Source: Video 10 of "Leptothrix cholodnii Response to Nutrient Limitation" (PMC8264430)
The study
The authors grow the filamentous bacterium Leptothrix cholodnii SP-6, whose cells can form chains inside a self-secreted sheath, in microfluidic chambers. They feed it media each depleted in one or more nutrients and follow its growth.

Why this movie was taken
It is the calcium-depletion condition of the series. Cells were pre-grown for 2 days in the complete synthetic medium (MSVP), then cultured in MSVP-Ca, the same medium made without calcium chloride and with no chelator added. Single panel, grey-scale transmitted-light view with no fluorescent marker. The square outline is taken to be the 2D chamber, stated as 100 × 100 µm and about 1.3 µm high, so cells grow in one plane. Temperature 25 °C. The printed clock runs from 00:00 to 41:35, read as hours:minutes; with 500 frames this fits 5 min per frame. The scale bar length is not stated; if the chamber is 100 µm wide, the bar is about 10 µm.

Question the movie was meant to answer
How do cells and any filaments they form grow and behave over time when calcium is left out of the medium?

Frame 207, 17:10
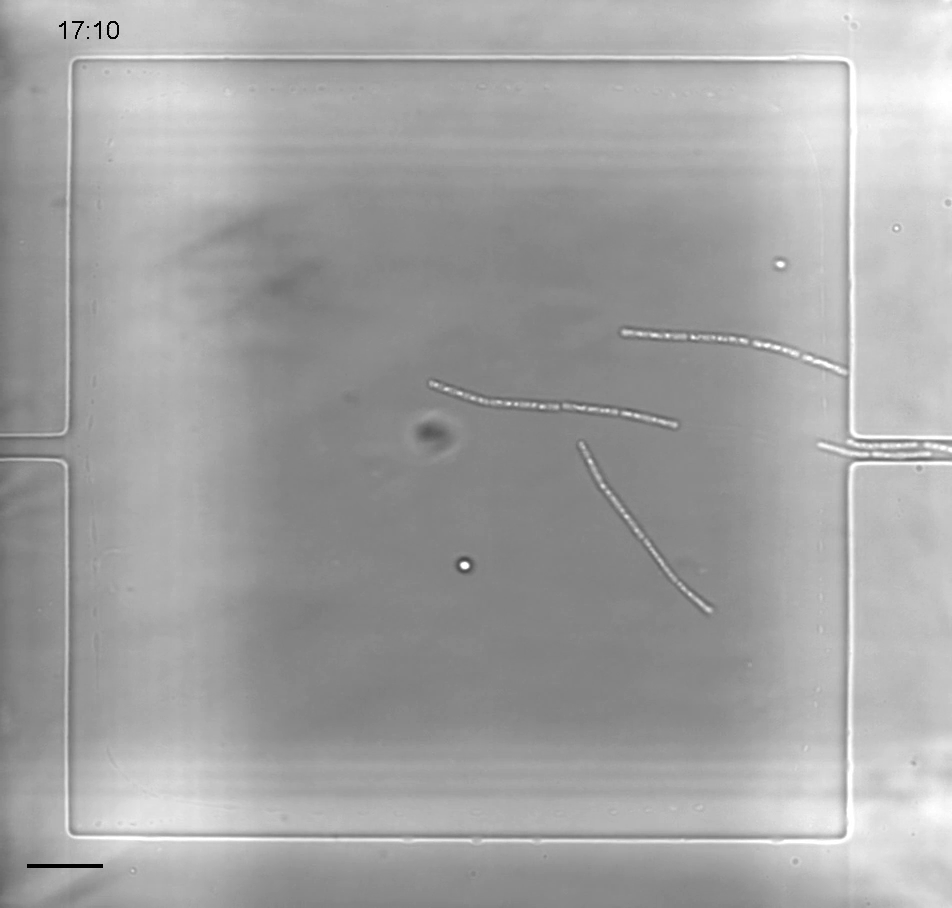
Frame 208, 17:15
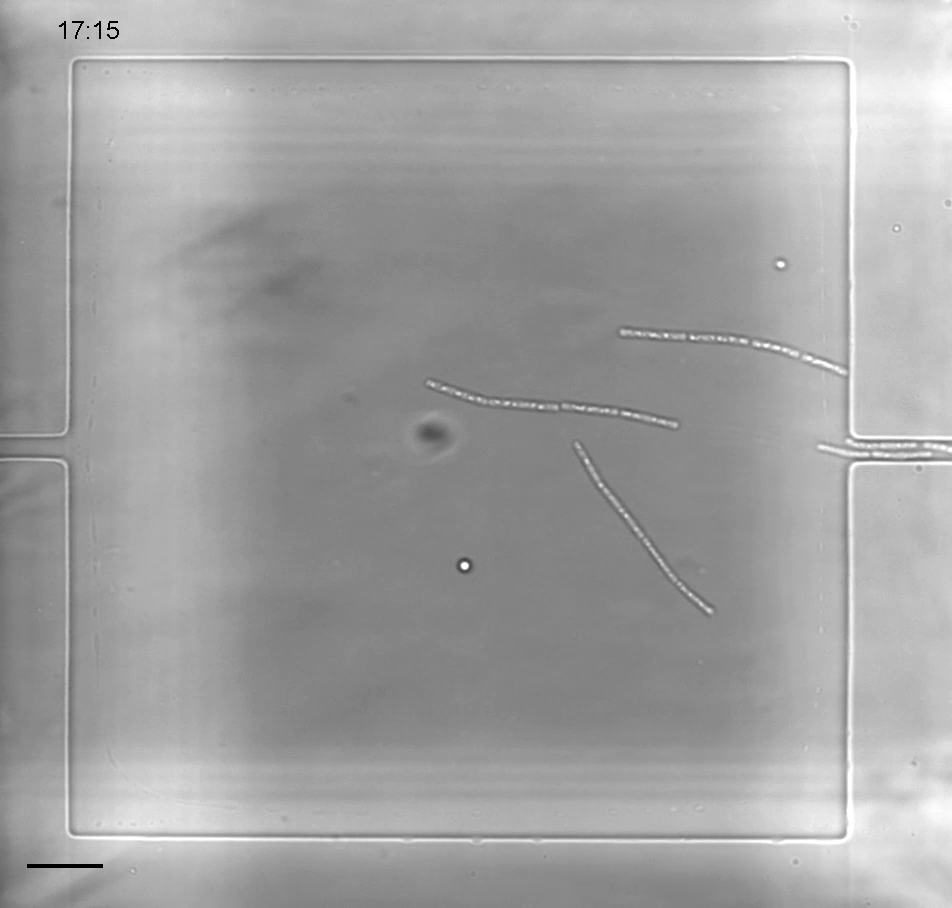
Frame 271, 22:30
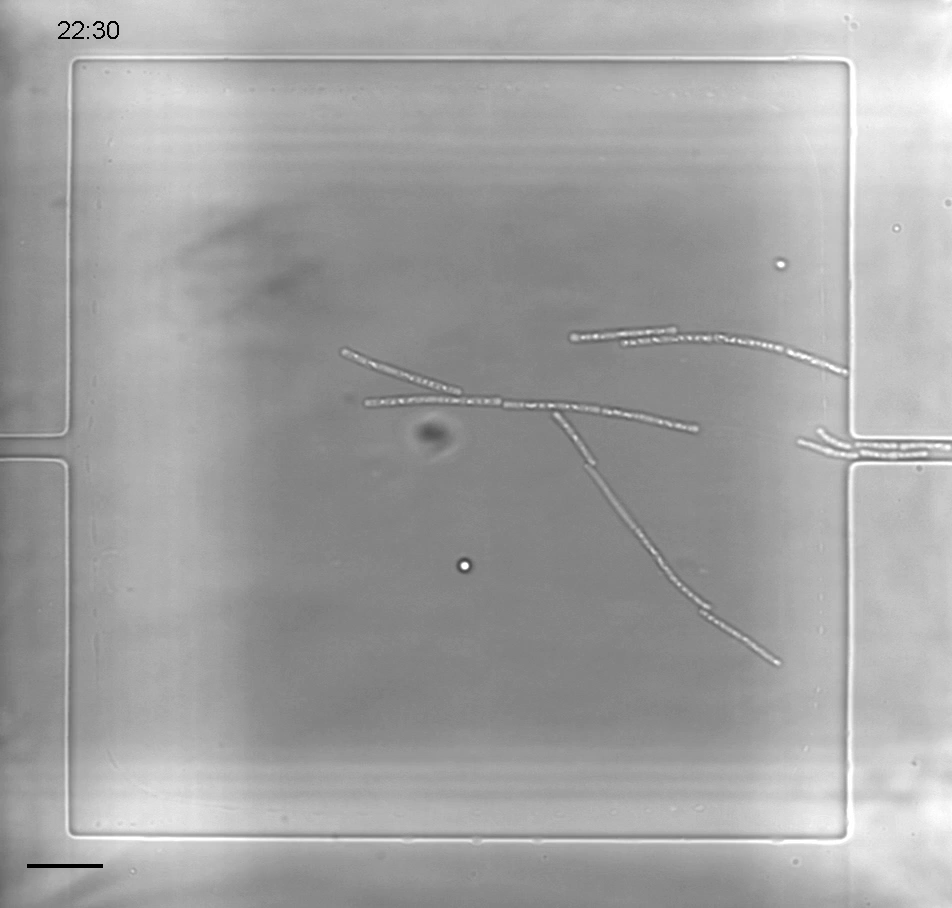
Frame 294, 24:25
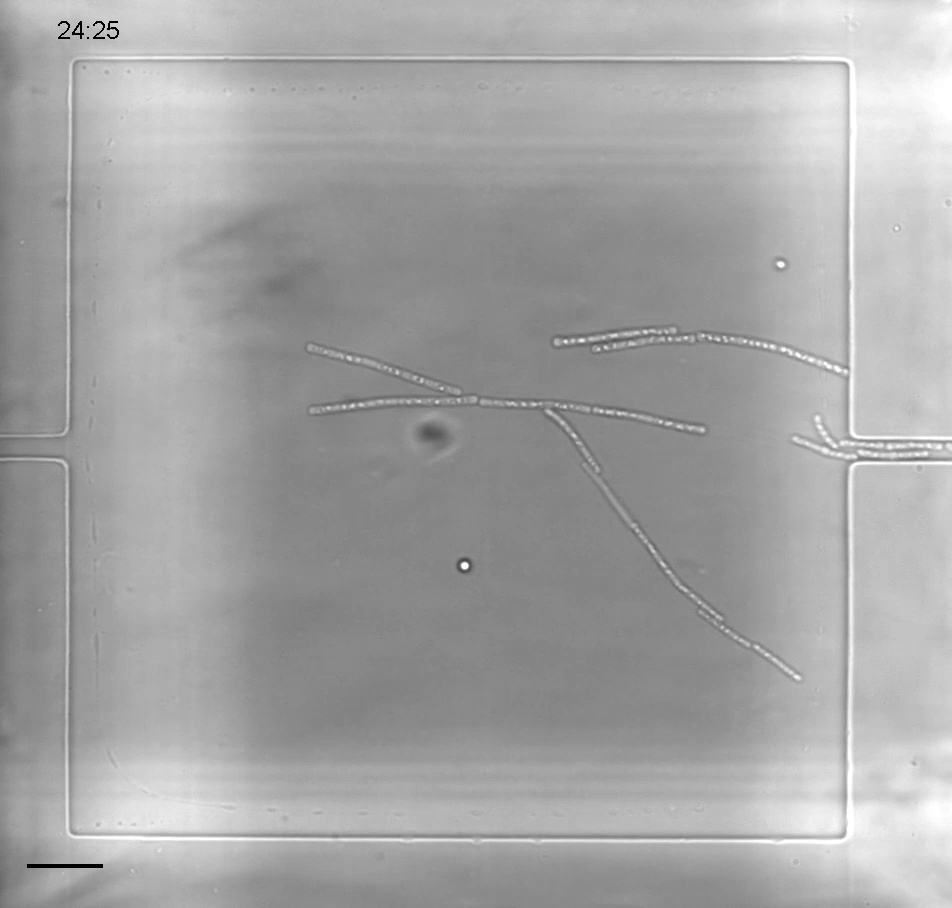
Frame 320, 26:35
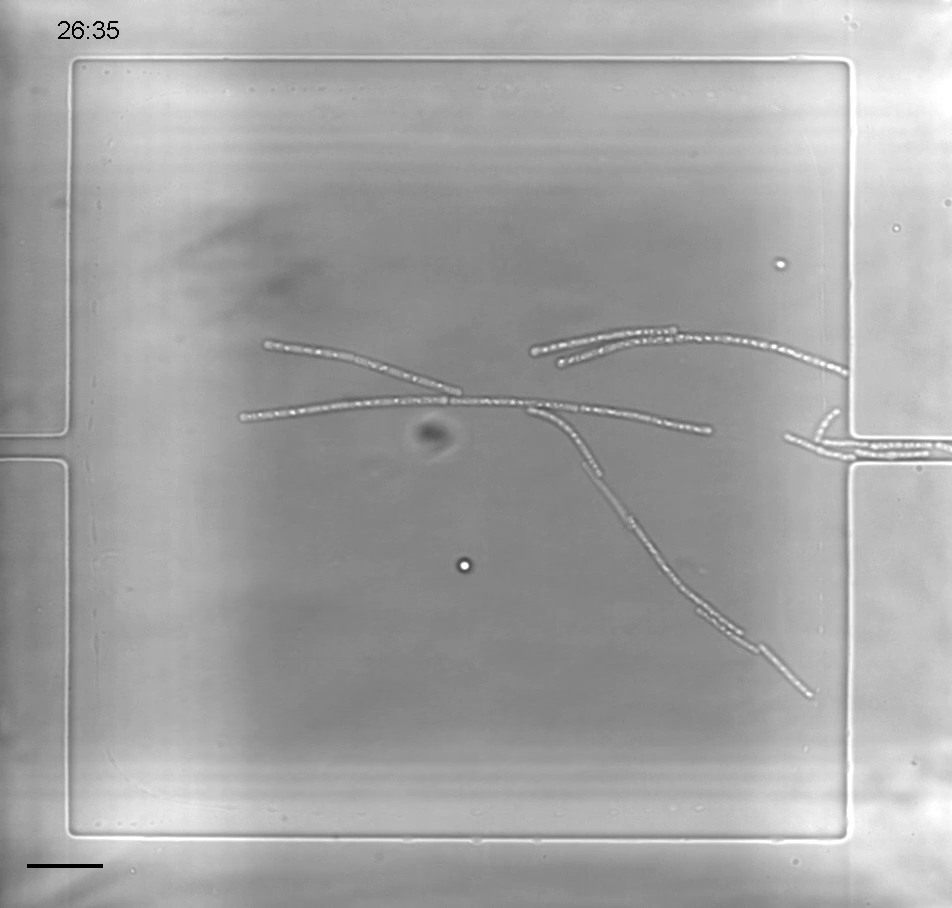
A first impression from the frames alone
A whole 12 µm stretch empties as one compartment and matches about a quarter of the filament. Near 21:20 the two yielding joints divide the roughly 44 µm chain into pieces of about 10, 23 and 10 µm, and the emptied stretch is about half of the central piece. It therefore resembles one of four equal units descended from the founder. It shortens by about 1 µm within one 5 min interval and then dims along its whole length. If it held several separate cells, they died almost together. If it was one long undivided cell, division had fallen behind elongation without calcium. Either would be new to the notes, which treat it simply as a stretch of cells. Prophage induction is another possible cause. The second ghost is only about 5 µm long, so unit size may vary.

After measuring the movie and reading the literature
One stretch of a calcium-starved filament dies at once
In one calcium-starved bacterial chain, a 12-micrometre stretch between two old division joints suddenly shrank and then lost its contents while both neighbours kept growing, which looks like the bursting of one unit, though whether that unit was one long cell or several could not be settled.

What could not be tested comes first. There is no membrane, DNA or viability dye, so neither the number of cells in the emptied stretch nor the cause can be settled, and the verified count is one event in one chain.

The event itself is real. In calcium-free medium the third founder had grown into a chain of about 41 µm with three deep joints. Between 21:05 and 21:10 the unit between the upper and central joints shortened from 11.8 to 10.45 µm, while both neighbours kept growing and a fixed bead did not change. Its signal fell in all six sub-blocks within two frames; granules then faded unevenly over the next hour, leaving a smooth faint tube. The tube stayed to the end, and living cells slid past beside it.

The lineage claim holds in outline. The lower end is the joint present from about frame 107 near the middle of the young chain; the upper end appears later, and the matching lower joint later still. The unit is therefore probably bounded by first-round and second-round division sites. The four units are not equal: 7.4, 11.8, 11.2 and 9.9 µm.

The best reading is autolysis. Magnesium-free medium is a positive control, because the authors call that autolysis: both founders there shortened by 8-13% in one interval, lost their granules and left the same faint tube.

Whether the unit was one cell is close to even. In favour, it dimmed together, stopped at both joints, spared touching neighbours and shows no internal gap as deep as a joint; clear joints in complete medium lie 3.3-7.9 µm apart, so 11.8 µm would be long. Against, joints in complete medium lower the signal only to levels that granule gaps reach here, the magnesium-free ghosts are smooth too, and another calcium-free filament has joints 6.0-8.1 µm apart. A general division lag without calcium is therefore not shown.

The paper describes splintering without calcium and autolysis only without magnesium, and Fig. 3 leaves the ghost out; images of Supplementary Figs 9 and 10 were not viewed. Autolysis leaving hollow sheaths is known in Leptothrix (PMC4381217, abstract only). This is a new case of a known kind: no similar mid-chain emptying appeared in sampled frames of five other movies. A membrane dye with a DNA stain would decide between one cell and several.

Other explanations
1) Two or more sister cells with unresolved septa, lysing within the same 5 min: about 45%. For: hidden septa are possible; 2 separate founders in MSVP-Mg lysed in the same interval, there under a shared external cause; granule loss here is uneven. Against: contacting neighbours survive, no stepwise loss.
Causes, all untested and compatible with either cell number:
2) Prophage or other lytic induction: about 10%. For: sudden, confined to one unit. Against: no debris seen and no spread to neighbours in about 20 h.
3) Mechanical rupture: about 15%. The joints were slipping just before.
Other:
4) Cells sliding out and leaving an empty sheath: under 3%; no cell exits, neighbours pass beside the tube.
5) Focus, exposure or codec artefact: under 2% (bead and neighbour unchanged).

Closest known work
Nearest opened: PMC8264430 (source): autolysis in MSVP-Mg, fragmentation in MSVP-Ca. Same: the lysis signature. Differs, and what is left as new: one internal unit of a growing -Ca chain lyses between two old division joints while its neighbours survive (1 event).
PMC5037351 (opened on lysis-related terms): Leptothrix OUMS1 cleaves into multicellular fragments; cites earlier work that autolysis gives empty sheaths. No unit-sized lysis found.
PMC4381217 (not opened, abstract only): OUMS1 autolyses in ultrapure water or acid buffer; sheaths in ageing cultures become hollow by spontaneous autolysis. Probably the closest in kind.
PMC10333910 (not opened, abstract only): under beta-lactams lysis probability rises with filamentation; different organisms and cause.

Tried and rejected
Wave of dimming: not found. Smooth ghost as proof of no septum: rejected, Mg ghosts are also smooth. General division lag without calcium: not supported, top filament joints are 6.0-8.1 µm apart. Paper's 8.5 µm newborn line as a yardstick: rejected, figure and chamber scales disagree. Equality of four units: not supported. First placement on the Mg filaments missed them, redone. Second 5 µm ghost: not identified.

